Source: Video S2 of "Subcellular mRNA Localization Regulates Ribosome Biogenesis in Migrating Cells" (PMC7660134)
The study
The authors examine where messenger RNAs encoding ribosomal proteins are found inside migrating human cells, and test what controls their position. These mRNAs share a short sequence at their 5′ end, the 5′TOP motif.

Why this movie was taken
It is part of the check of a live reporter system in MDA-MB231 human breast cancer cells. The cells carry a doxycycline-inducible β-globin reporter mRNA with MS2 repeats and, if this is Video S2, a normal (wild-type) 5′TOP motif, after 2 µg/mL doxycycline for 12 h. They also make MCP-GFP, a fluorescent protein that binds the MS2 repeats; its signal is shown in white on black. Single panel, live spinning disk confocal, 100× magnification, one frame every 200 ms for 10 s. No clock or scale bar.

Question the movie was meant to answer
How is the MCP-GFP signal distributed in these cells, and does it change or move over the recording?

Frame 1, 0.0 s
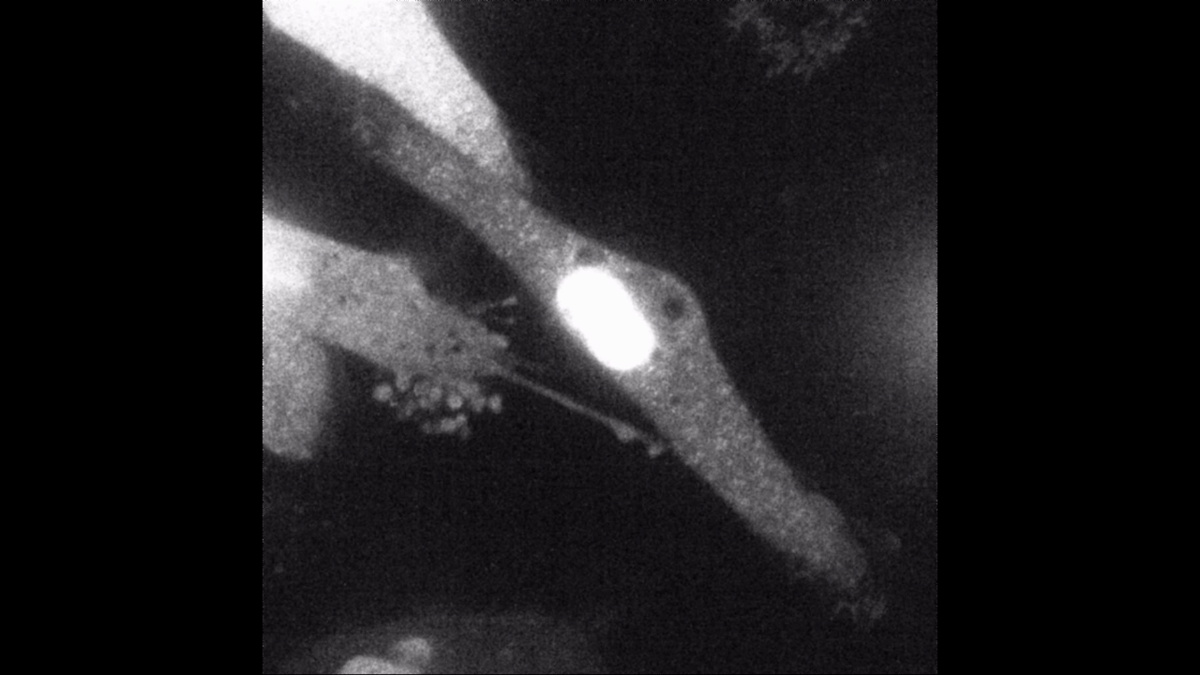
A migrating breast cancer cell can place an mRNA in a protrusion by transporting it, anchoring it or protecting it locally from decay. Messages for ribosomal proteins carry the 5′TOP motif, known from other work to tie their translation to growth signalling through mTORC1 and LARP1. Here the reporter is meant to test what that motif does to an mRNA's position: MCP-GFP binds the MS2 repeats, so a reporter mRNA carrying many copies should appear as a small, mobile speck above the unbound protein.

The central cell is stretched into two long, opposed extensions, a shape typical of mesenchymal migration. It holds most of its MCP-GFP in the nucleus, which is saturated, so transcription sites cannot be seen there. Many MCP-GFP constructs carry a nuclear import signal, which would probably explain this store. Its cytoplasm is dimmer and finely granular along both extensions, while round compartments beside the nucleus exclude the protein. Some grains may be reporter mRNPs, but unbound MCP-GFP and camera noise contribute too, and only persistence across frames can separate them. Neighbours express very different amounts, and one extends a thin process toward the central cell. No grain stands out as strongly concentrated at either tip.

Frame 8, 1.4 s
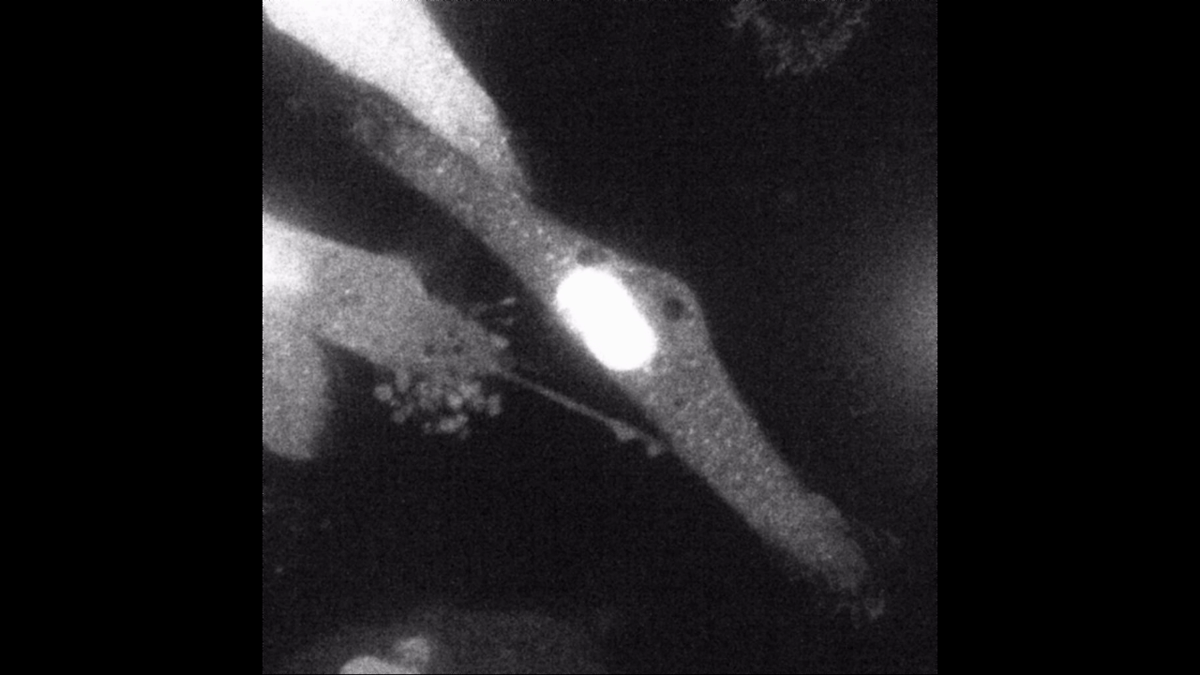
The central cell's cytoplasm probably contains many reporter mRNPs moving by short, undirected steps. Bright MCP-GFP specks recur along both extensions, but their arrangement changes from one 200 ms frame to the next, while the nucleus, the excluded round compartments and the cell outline stay in place. The neighbour with the thin process has smoother cytoplasm of similar or greater brightness, with few comparable specks, so camera noise alone is a less likely explanation for the grains. That neighbour may make little reporter, or its unbound MCP-GFP may hide the particles.

In other mammalian cells, cytoplasmic mRNPs mostly diffuse, covering roughly half a micrometre in a fifth of a second and slipping out of a thin confocal section. That would explain why few specks can be followed with confidence here. No procession of particles runs toward either tip and none accumulates there, but 1.4 s is too short to rule out occasional motor transport or slow enrichment.

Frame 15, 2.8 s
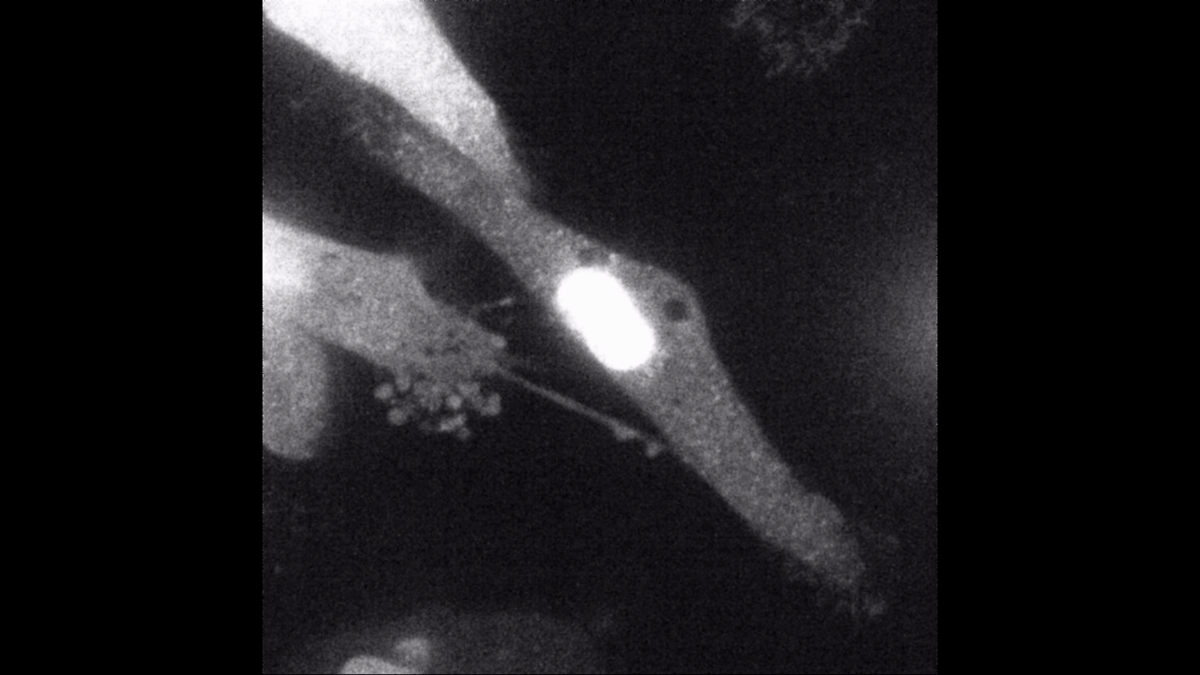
The central cell keeps its MCP-GFP distribution steady while the probable reporter mRNPs within it keep reshuffling. Specks are about as numerous at 2.8 s as at 1.4 s in both extensions, though few hold their places, so nothing suggests loss of mRNA. Particles moving in and out of the optical section would produce such turnover. A bright speck now lies beside a round, excluded compartment near the nucleus, but I cannot trace it back as one particle. Neither tip gains signal.

The neighbour with the thin process carries a cluster of rounded, bleb-like protrusions filled with MCP-GFP, so signal in a small protrusion need not mean localized mRNA; unbound protein can probably enter too. One of them, at the cluster's outer edge, is growing: faint at the start, it is a distinct round body by 2.8 s, with its local signal roughly doubled. Most other blebs keep their places. In other cells a bleb inflates with cytoplasm over about 10 to 30 s and retracts over one to two minutes (PMC4632591), so this may be early inflation, although a bleb rising into the optical section would look similar.

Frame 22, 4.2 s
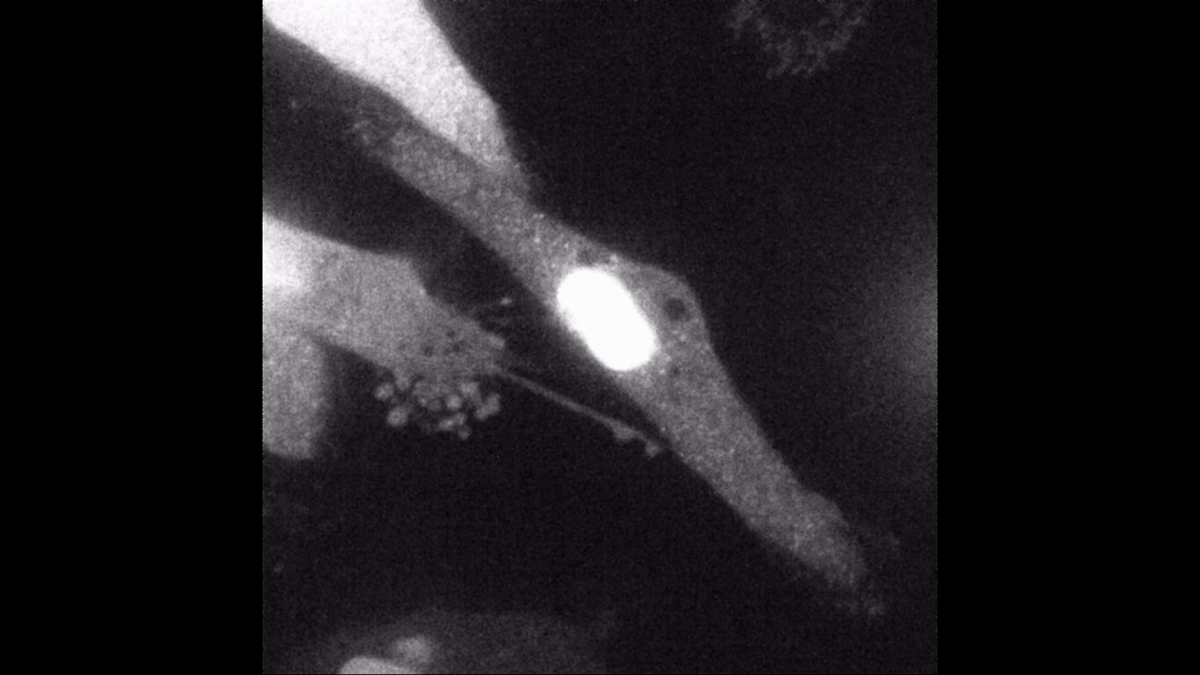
The central cell still has probable reporter mRNPs in the neck between its nucleus and the extension that runs alongside the bright neighbour. Specks stand out there at 4.0 s and nearby frames, shift between frames without advancing together, and neither tip brightens.

One site behaves differently: a bright speck recurs beside the round, excluded compartment at the nucleus, in almost the same place at 2.8, 4.0 and 4.2 s, though its brightness varies. A freely diffusing mRNP would probably have left within a second, so this may be a particle held by the endoplasmic reticulum or crowded cytoplasm. Successive particles visiting one spot, or GFP trapped in a small organelle, would look similar.

A second small excluded compartment emerges from the nuclear edge on the free-extension side, distinct by 3.6 s and shifting outward, while an older one nearby stays put. It is probably a vesicle starting to move. The neighbour's cytoplasm stays comparatively smooth, and its bleb cluster keeps remodelling: the growing bleb enlarges further and a second one begins to swell on the opposite side of the cluster.

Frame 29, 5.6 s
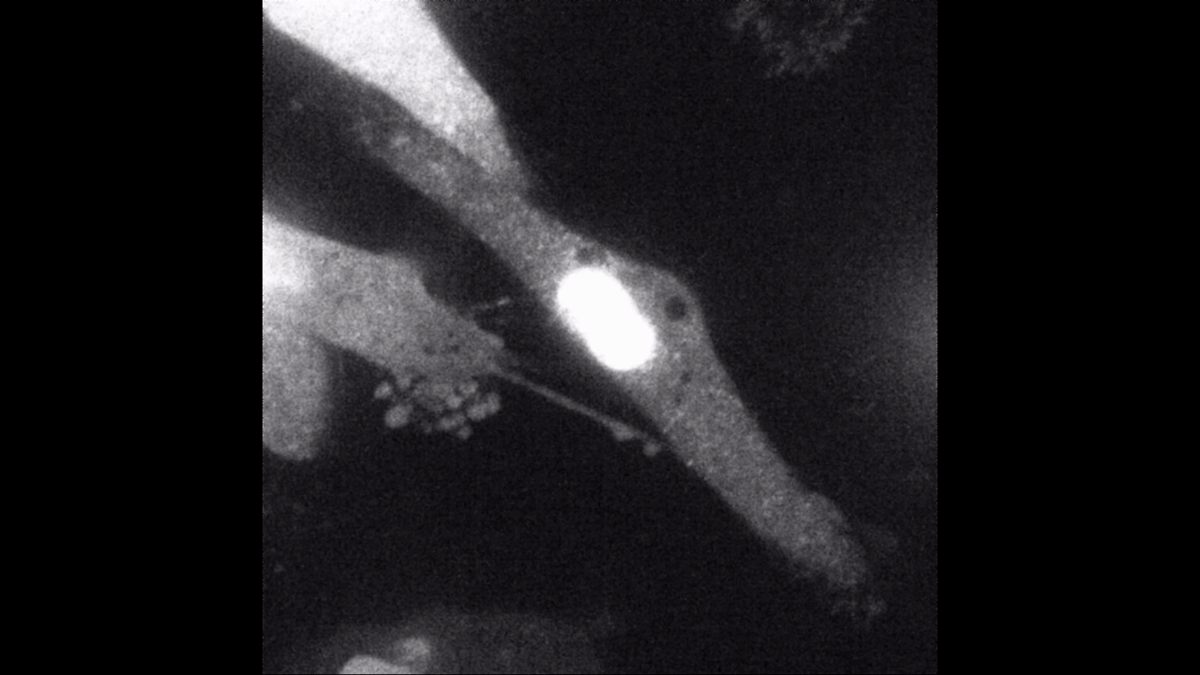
The central cell still shows no net transport of its probable reporter mRNPs toward either tip. By 5.6 s there are fewer of the brightest specks in the free extension but somewhat more in the neck beside the nucleus, within the usual frame-to-frame variation. That fits particles crossing the optical section and gives no sign of a changing mRNA amount.

The speck beside the excluded compartment is still suggested at 4.8 s but is no longer distinct at 5.6 s. That weakens stable anchoring there and favours temporary retention, or successive particles visiting the spot. Another bright speck stands out at 5.6 s on the cell margin, near the end of the neighbour's thin process; one sighting cannot show whether it is held there.

The cell does move a larger cargo: the small excluded compartment that emerged at the nuclear edge travels into the free extension by about its own width, nearly straight, while the older one beside it hardly shifts. A steady one-way path favours motor transport, probably along microtubules, over jostling. The neighbour's two growing blebs keep swelling as a bleb next to one of them fades.

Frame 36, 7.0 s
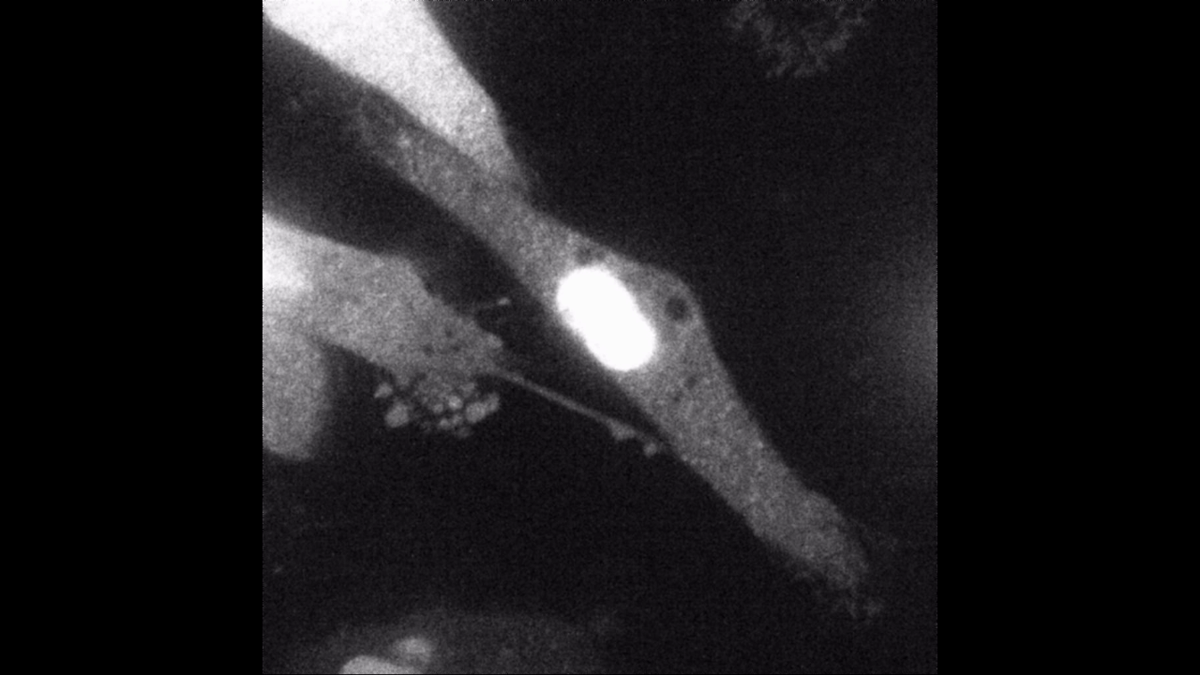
The central cell appears to hold a few bright particles in place while most of its probable reporter mRNPs keep reshuffling. Toward the far end of the extension beside the bright neighbour, a speck stays at nearly the same spot from 6.6 to 7.0 s, where a weaker one was already suggested at 5.6 s. The speck on the cell margin, near the end of the neighbour's thin process, also returns at 6.6 s in its 5.6 s position. Free diffusion makes such repeats less likely, so these particles are perhaps confined by the cytoskeleton or membranes, or clustered into slower granules. Successive visitors, GFP trapped in an organelle, or membrane at the cell contact remain possible.

Neither speck advances, and the extensions gain no signal at their tips, so local retention fits better than motor transport over this interval. The small excluded compartment, in contrast, continues outward along the free extension, so directed movement of a vesicle is visible when it happens. The neighbour's two growing blebs are now the largest in the cluster, while two smaller ones near them lose signal. Opposite changes side by side fit inflation and retraction of individual blebs better than a focus shift of the whole cell.

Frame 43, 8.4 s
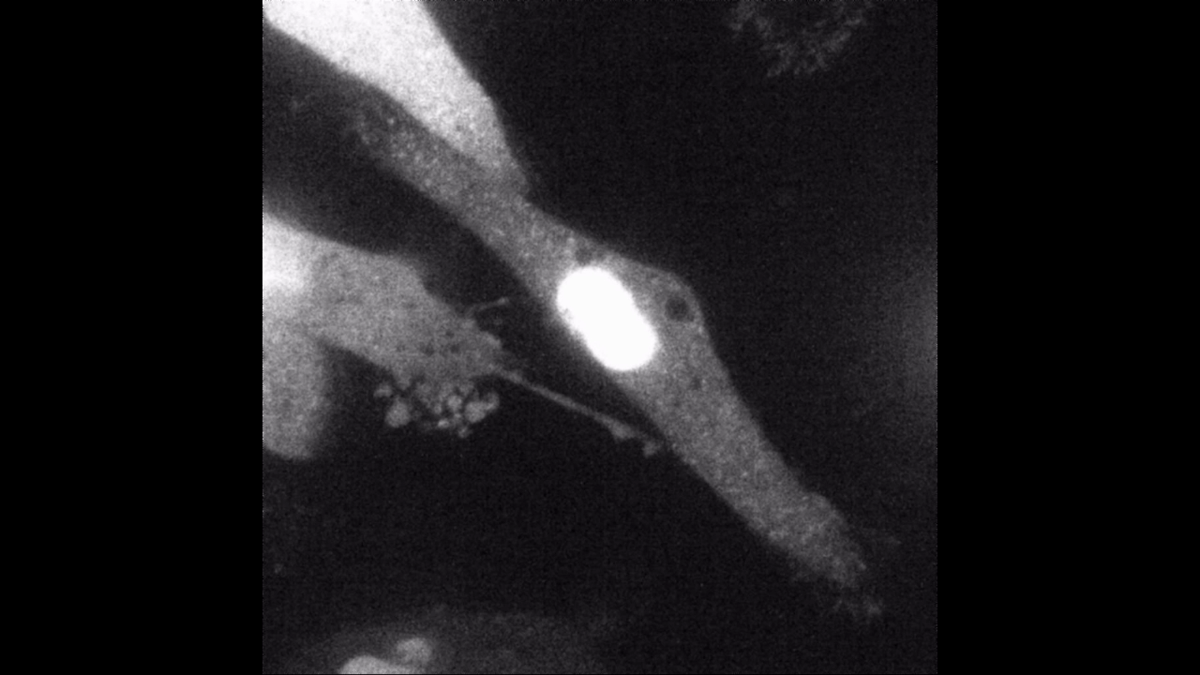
The central cell releases or loses from view one of its apparently held particles, while other probable reporter mRNPs keep exchanging through the optical section. The speck in the extension beside the bright neighbour stays near its earlier position until about 7.4 s, then blurs into the granular cytoplasm by 8.0 s. That favours retention for roughly a second over stable anchoring, perhaps by transient contact with membrane or cytoskeleton.

Farther toward that tip, another speck is distinct in nearly the same place at 8.2 and 8.4 s. I cannot connect the two positions through the intervening frames, so this is not evidence of a motor-driven run; a different particle entering focus is equally plausible. Neither extension gains signal overall at its tip.

Both small excluded compartments on the free-extension side of the nucleus are still present. The one that left the nuclear edge has moved a little farther out and is slowing, while the stationary one has become fainter, probably by sinking partly out of focus. The neighbour's two large blebs have stopped growing, and smaller blebs beside them continue to shrink.

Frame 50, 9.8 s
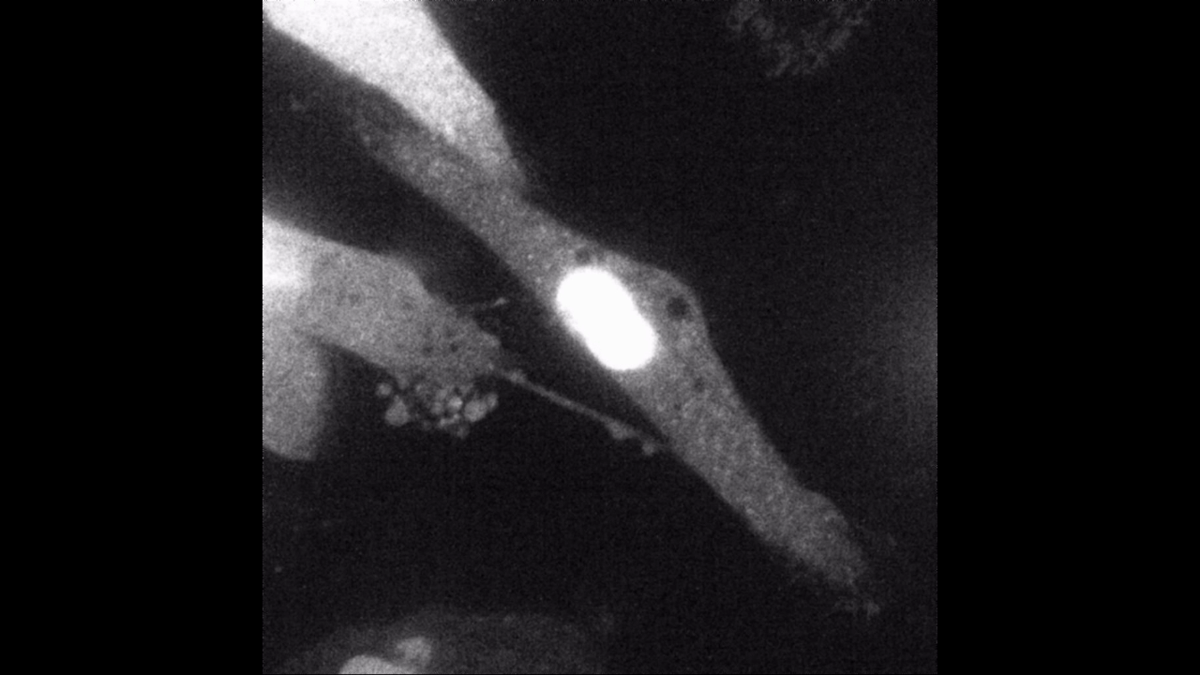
The central cell ends the recording with its MCP-GFP distributed much as it began: a saturated nuclear store, granular cytoplasm in both extensions, and no build-up at either tip. Its cytoplasm has dimmed by a little under a tenth, as has the neighbour's, which fits bleaching; the tips keep nearly the same brightness relative to the rest of the extension. Probable reporter mRNPs keep exchanging through the optical section, and at 9.8 s specks are about as numerous as in other frames. The speck near the tip beside the bright neighbour at 8.4 s is no longer distinct at 9.8 s, again favouring brief retention over anchoring.

The neighbour's short, fine projection keeps a bright end in nearly the same place. This is perhaps a small swelling filled with unbound protein, and it need not contain mRNA.

Mostly undirected movement therefore fits these ten seconds best. Slow enrichment by rare transport or local protection from decay could take minutes to hours, so this movie cannot exclude it, nor can it show what the 5′TOP motif does without the matching control reporter.

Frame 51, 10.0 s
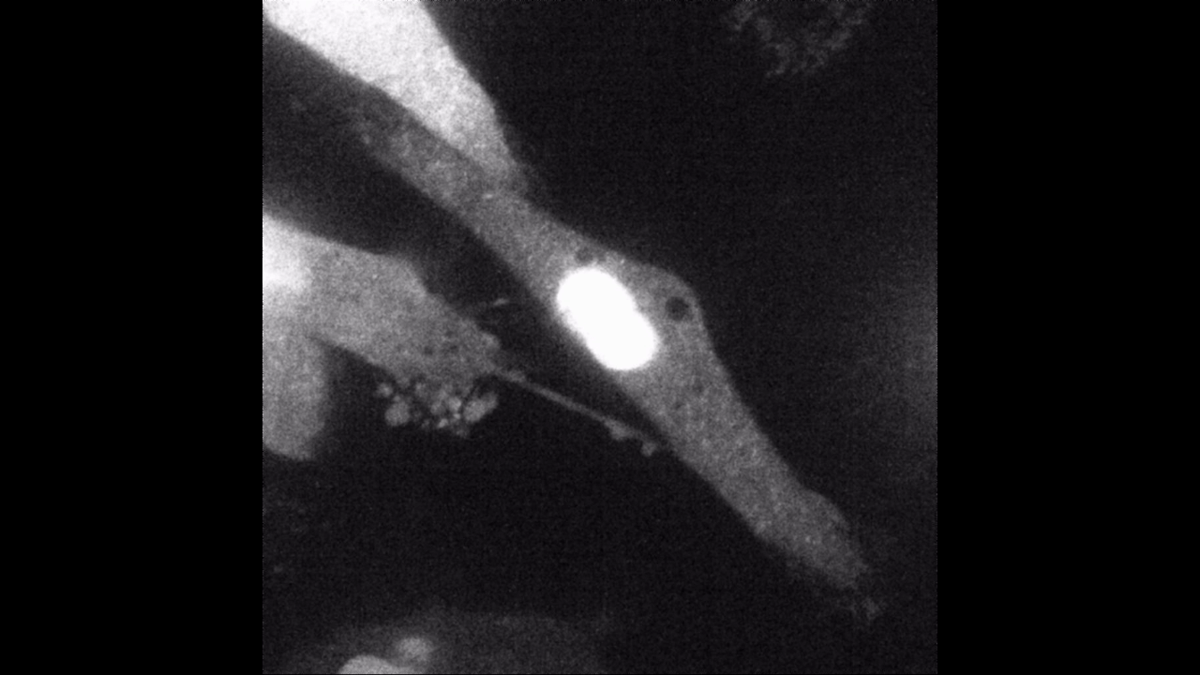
The central cell keeps its MCP-GFP distribution unchanged over this last 200 ms, while individual probable reporter mRNPs still turn over in view. A bright, slightly elongated speck appears in the extension beside the bright neighbour, near that neighbour's tapered end, where none stood out at 9.8 s. An mRNP diffusing into the optical section could do this within one frame, and movement during the exposure might explain its elongation. A single sighting shows neither direction nor speed, so it is not evidence of motor transport.

The neck beside the nucleus looks a little smoother than at 9.8 s, but its number of specks stays within the usual frame-to-frame variation. Particles leaving focus, or compression, explain so quick a change better than mRNA decay. The fine processes at the opposite tip show no change beyond noise, and that tip gains no MCP-GFP.

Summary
Reporter mRNA carrying MS2 repeats gathers MCP-GFP and should appear as mobile specks above the unbound protein. Throughout the recording, the stretched central cell keeps a saturated nuclear store and dimmer, granular cytoplasm in both extensions. Its probable mRNPs change arrangement within 200 ms while the nucleus, cell outline and large excluded compartments stay nearly still, which fits mostly undirected movement through a thin optical section. The number of specks varies between frames without a lasting fall. The cytoplasm dims by a little under a tenth, as the neighbour's does, which fits bleaching.

A few specks recur in place: beside an excluded compartment (2.8 to 4.8 s), at the margin (5.6 and 6.6 s) and in the extension beside the bright neighbour (6.6 to 7.4 s). Brief retention is likely but unproven. I saw no directed run of a speck and no build-up at either tip. A small excluded compartment does travel one way, from the nuclear edge into the free extension, from about 2.4 s onward. In the neighbour, two blebs swell during roughly 1 to 7 s while others beside them shrink.

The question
The movie answers this partly. MCP-GFP is concentrated in the central cell's nucleus and spread through its cytoplasm into both extensions, without enrichment at either tip, and this overall distribution holds from 0.0 to 10.0 s. Within it, fine specks change between frames, and a few recur in place. Of the three matching recordings from the same paper, two show nuclear MCP-GFP with smooth cytoplasm and one shows grains like these. The grains are therefore probably reporter mRNPs and this cell was probably induced, although the files are unlabelled. Unbound MCP-GFP, noise and compression prevent reliable tracking, and the saturated nucleus hides any transcription sites. Ten seconds cannot exclude slow enrichment. Because which reporter is shown remains uncertain, the movie cannot say what the 5′TOP motif does.

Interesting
1. Some specks stay in place for about a second while others reshuffle. They could be mRNPs held by the endoplasmic reticulum or cytoskeleton, or GFP in organelles. Confidence is low. In fibroblasts, puromycin, which releases ribosomes from mRNA, makes β-actin mRNA move faster (PMC4764586). Faster, brighter single-particle tracking with an ER marker, with and without puromycin, would test translation-linked retention here.

2. Two of the neighbour's blebs grow from faint bodies to the largest in the cluster by about 7 s and then level off, while two others lose signal. Inflation of some blebs and retraction of others fits better than a focus shift of the whole cell, though single blebs may also move through focus. I am sure of the change and fairly confident of the cause. Longer z-stacks with a membrane marker, with and without the myosin inhibitor blebbistatin, would test it.

3. One small excluded compartment moves steadily from the nuclear edge into the free extension, by about a third of the nucleus's length between 2.8 and 10.0 s, and slows after 8 s; its neighbour barely moves. It is perhaps an endosome or macropinosome carried by a motor, a kind of directed run that no mRNA speck showed. Confidence is high for movement, moderate for motor transport, low for identity. Fluorescent dextran uptake, lysosome or lipid-droplet dyes, and nocodazole to remove microtubules would test these.

